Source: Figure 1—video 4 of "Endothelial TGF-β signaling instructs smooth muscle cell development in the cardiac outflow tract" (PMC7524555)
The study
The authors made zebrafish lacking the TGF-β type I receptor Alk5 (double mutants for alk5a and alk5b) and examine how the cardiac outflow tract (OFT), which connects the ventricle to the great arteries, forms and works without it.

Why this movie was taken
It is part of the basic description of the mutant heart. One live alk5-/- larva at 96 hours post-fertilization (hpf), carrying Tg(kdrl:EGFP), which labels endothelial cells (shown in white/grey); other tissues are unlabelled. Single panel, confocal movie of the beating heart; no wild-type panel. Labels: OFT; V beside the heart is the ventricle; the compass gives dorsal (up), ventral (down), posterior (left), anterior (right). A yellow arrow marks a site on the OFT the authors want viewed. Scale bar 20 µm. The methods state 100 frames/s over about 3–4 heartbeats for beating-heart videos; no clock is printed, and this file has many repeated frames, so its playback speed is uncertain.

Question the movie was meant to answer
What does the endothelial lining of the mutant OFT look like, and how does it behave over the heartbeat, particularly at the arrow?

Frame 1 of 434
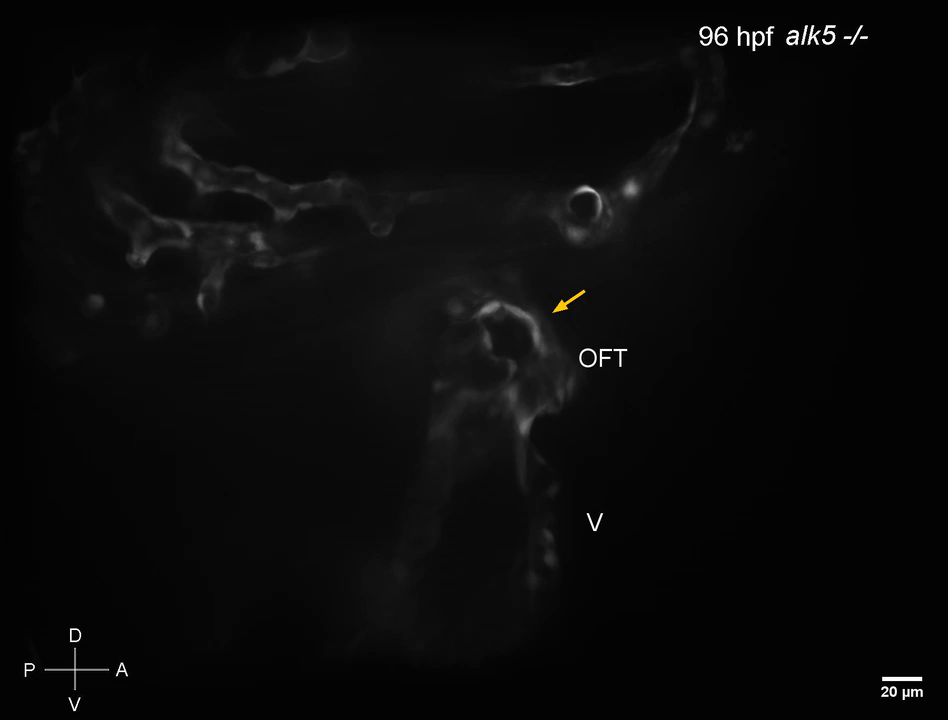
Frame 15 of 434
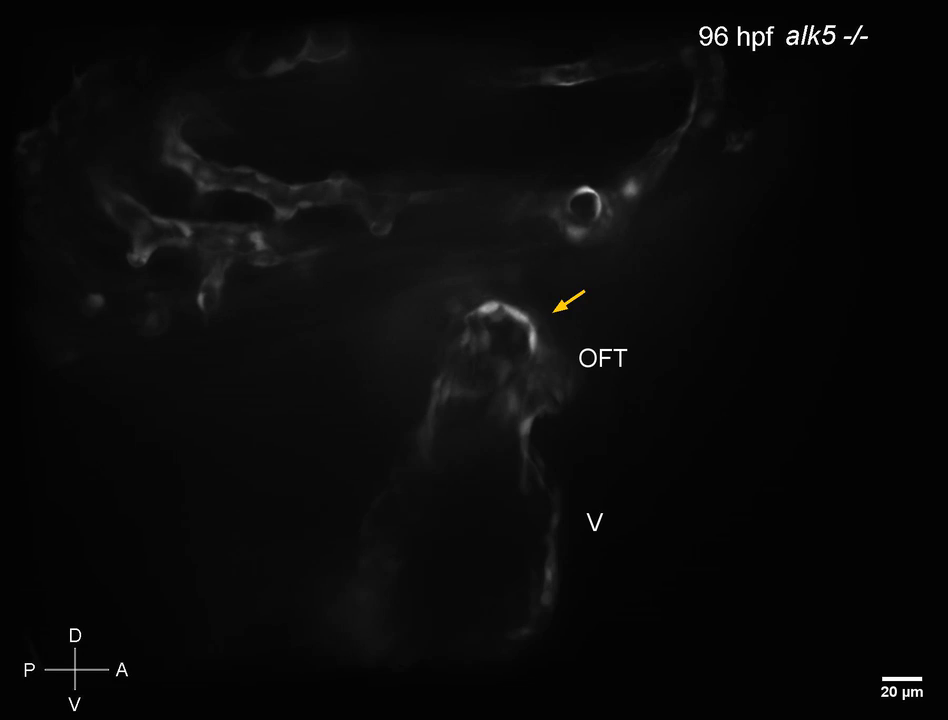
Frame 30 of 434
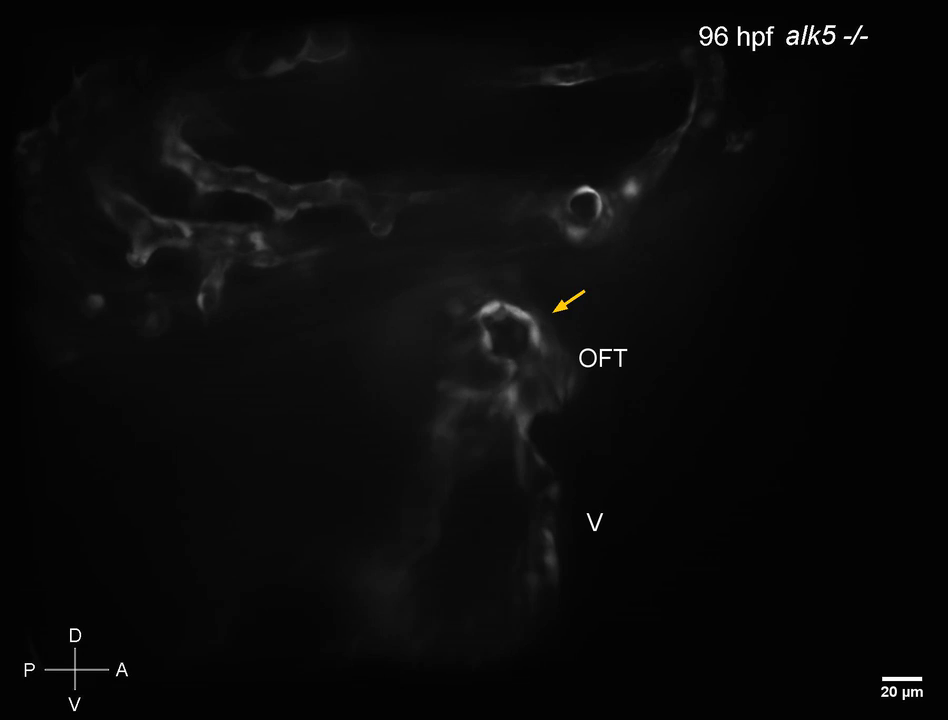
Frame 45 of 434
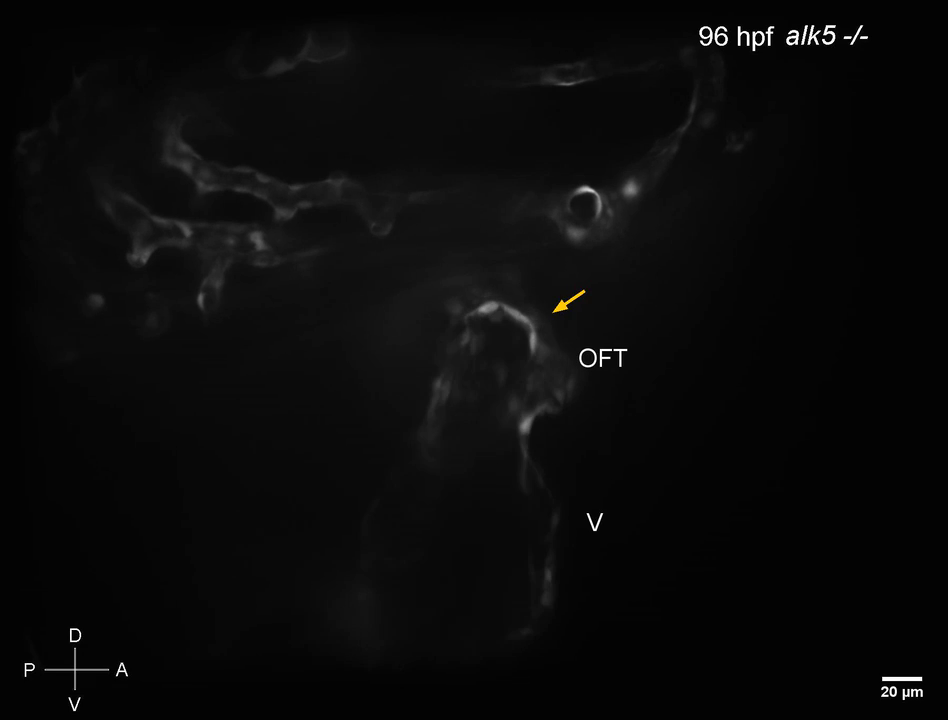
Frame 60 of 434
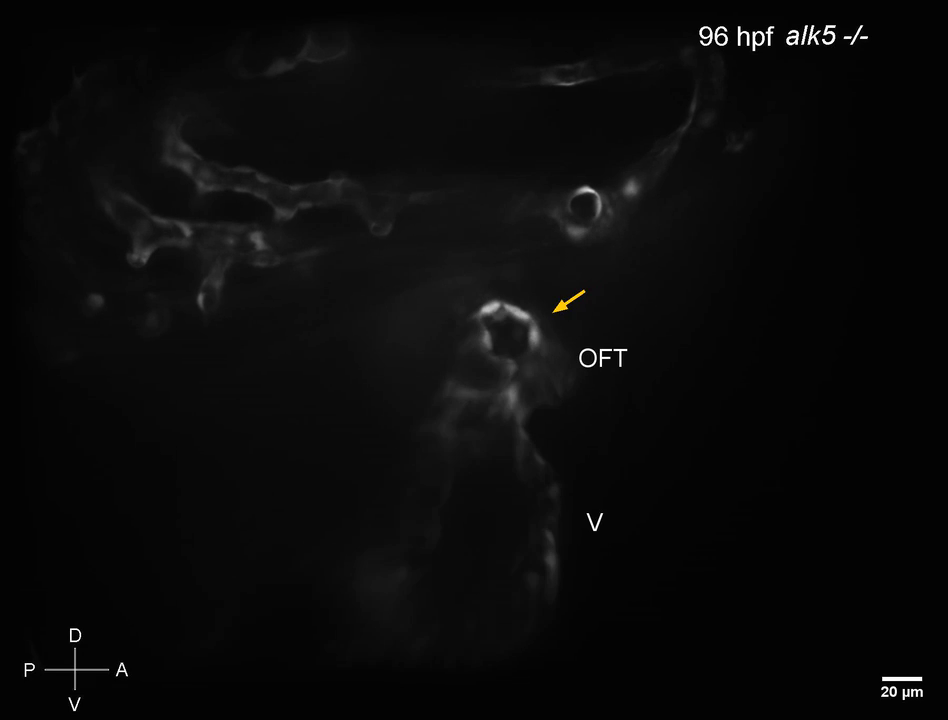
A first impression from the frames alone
The dorsal OFT looks like a closed dome, with no outlet visible in any phase. Seen: the arc caps the lumen dorsally in every sampled phase, including 75 and 105 when the base is open and the ventricle is ejecting. No dark channel leads from it toward a head vessel. Established: the OFT should empty into the ventral aorta. Inference: the outlet may simply lie outside this plane. It could also be narrowed, kinked or misconnected in this mutant, in which case ejected blood would stretch the OFT sides and then return to the ventricle. The background does not raise this possibility, and it would change how the bulge is read.

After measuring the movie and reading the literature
Mutant outflow tract has a closed midline roof
In the one mutant fish filmed here, the top of the heart's outflow tract is closed in the imaged plane in every heartbeat phase; the paper already gives the likely reason, since the single midline artery that should leave there never forms and two side vessels replace it.

Three tests that the wider claim needs could not be run: a z-stack through this larva, dye or bead flow, and a change of outlet resistance. What follows is one plane of one 96 hpf mutant, helped by one mutant, one wild type and one rescued larva at 78 hpf.

The outflow tract of a fish heart should empty into one midline vessel, the ventral aorta. The first reader saw a closed dome instead. That is in the pixels. The file holds 29 distinct images from about 11 phases. Leaving the dark lumen dorsally means crossing a wall 26-43 grey levels above it in 29 of 29. The same test finds the ventral side open in 8 of 29. The dome is not uniformly strong: the posterior shoulder gives 7-26, never open but sometimes no stronger than the ventral side when closed.

The mutant seen from below has a thin distal wall with a bud at each corner. Wild type and rescue continue into a midline tube. In brightfield, intensity changes at both mutant corners (3.6, 2.8) but hardly beyond the midline roof (0.83; background 0.69). Motion in the wild-type ventral aorta is mostly forward (99 steps against 26), whereas the mutant midline (73 against 86) and both corners (43 against 52, 54 against 69) go to and fro. That fits backflow, but it also means I have not shown that the side exits carry blood onward.

The paper reports this anatomy: no ventral aorta, two independent vessels to the arches, and retrograde flow into the ventricle, shown again in Figures 5E and 6E. The ventral aorta is normally bilateral at 48 hpf and single by 72 hpf, so the mutant resembles the earlier state; that is my inference.

The first reader's interpretation is partly supported. Out of plane and misconnected both fit, and backflow is reported. That a restricted outlet stretches the tract is untested. Against it as first cause, excess proliferation by 36 hpf and widening by 54 hpf come earlier.

The authors label the ring under this arc as endothelium around a rupture, and the figure's and movie's arrows mark opposite sides. The dark space opens into the ventricle in some phases, as a lumen would. One plane cannot settle whether the ring is rupture, roof or vessel mouth.

The finding is real, but the source paper already explains it.

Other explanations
1. A normal ventral aorta, simply out of plane: about 7%. For: single plane, weak posterior shoulder. Against: the paper reports no VA in mutants (n > 30).
2. The arc is the rim of an endothelial rupture, as the authors label it: about 30% as a description of the ring, and not exclusive of the missing VA. For: movie legend and Fig 1L,L'; dextran leakage in 7/11 mutants against 0/10. Against: the dark space joins the ventricle ventrally in 8 of 29 images, as a lumen would. The figure's white arrow marks the ventral-posterior edge, the movie's yellow arrow the dorsal-anterior arc.
3. The ring is the mouth of a lateral vessel seen end-on: about 15%, inference. For: position. Against: about 24 by 30 um by eye, which looks large beside the 78 hpf corner buds.
4. Display, focus or compression artefact: under 3%. Present in 29 of 29 images, unsaturated.
5. A narrowed outlet drives the distension: not testable here. Lack of net forward motion at the corners is compatible with it but is one larva and shows no cause. Against it as first cause: excess endothelial proliferation by 36 hpf and a wider OFT by 54 hpf. Endothelial alk5b restores both VA and expansion, so it does not separate the two ideas. In Fig 6, fbln5 gives partial VA and morphology rescue in 6/9 and a broad spread of expansion, which also does not separate them.

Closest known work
PMC7524555 (source; opened in passages and figures): same mutant; missing VA, two lateral vessels, retrograde flow. It does not point out the closed roof in this movie. PMC13195751 (opened in passages), the nearest other paper: the VA is initially bilateral at 48 hpf and single by 72 hpf, which two exits resemble; its own retinoic acid phenotype, an elongated posterior VA branch, differs. PMC8990920 (opened in passages): ltbp1/ltbp3 double mutants, OFT aneurysm with aortic regurgitation at 72-120 hpf; no missing VA in the passages read. PMC1635039 (not opened; abstract opening only): mouse neural-crest Alk5 loss, different tissue and species. Left as new: only the phase-by-phase measurement of the roof and the ring-labelling question, neither of which changes the biology.

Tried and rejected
Fixed-radius polar profile: apparent gap near 160 degrees not confirmed by the wider barrier test, though the wall there is weak. Barrier test on 78 hpf confocal movies: clean for wild type (0.1, open), inconclusive in mutant and rescue. Kymograph into the left corner: no resolvable forward tracks. Direction test: forward flow found in the wild-type VA but no net forward flow at either mutant corner, so working side exits are not shown. No beat timing claimed, since the movie is strobed. Five literature searches found no closer case.

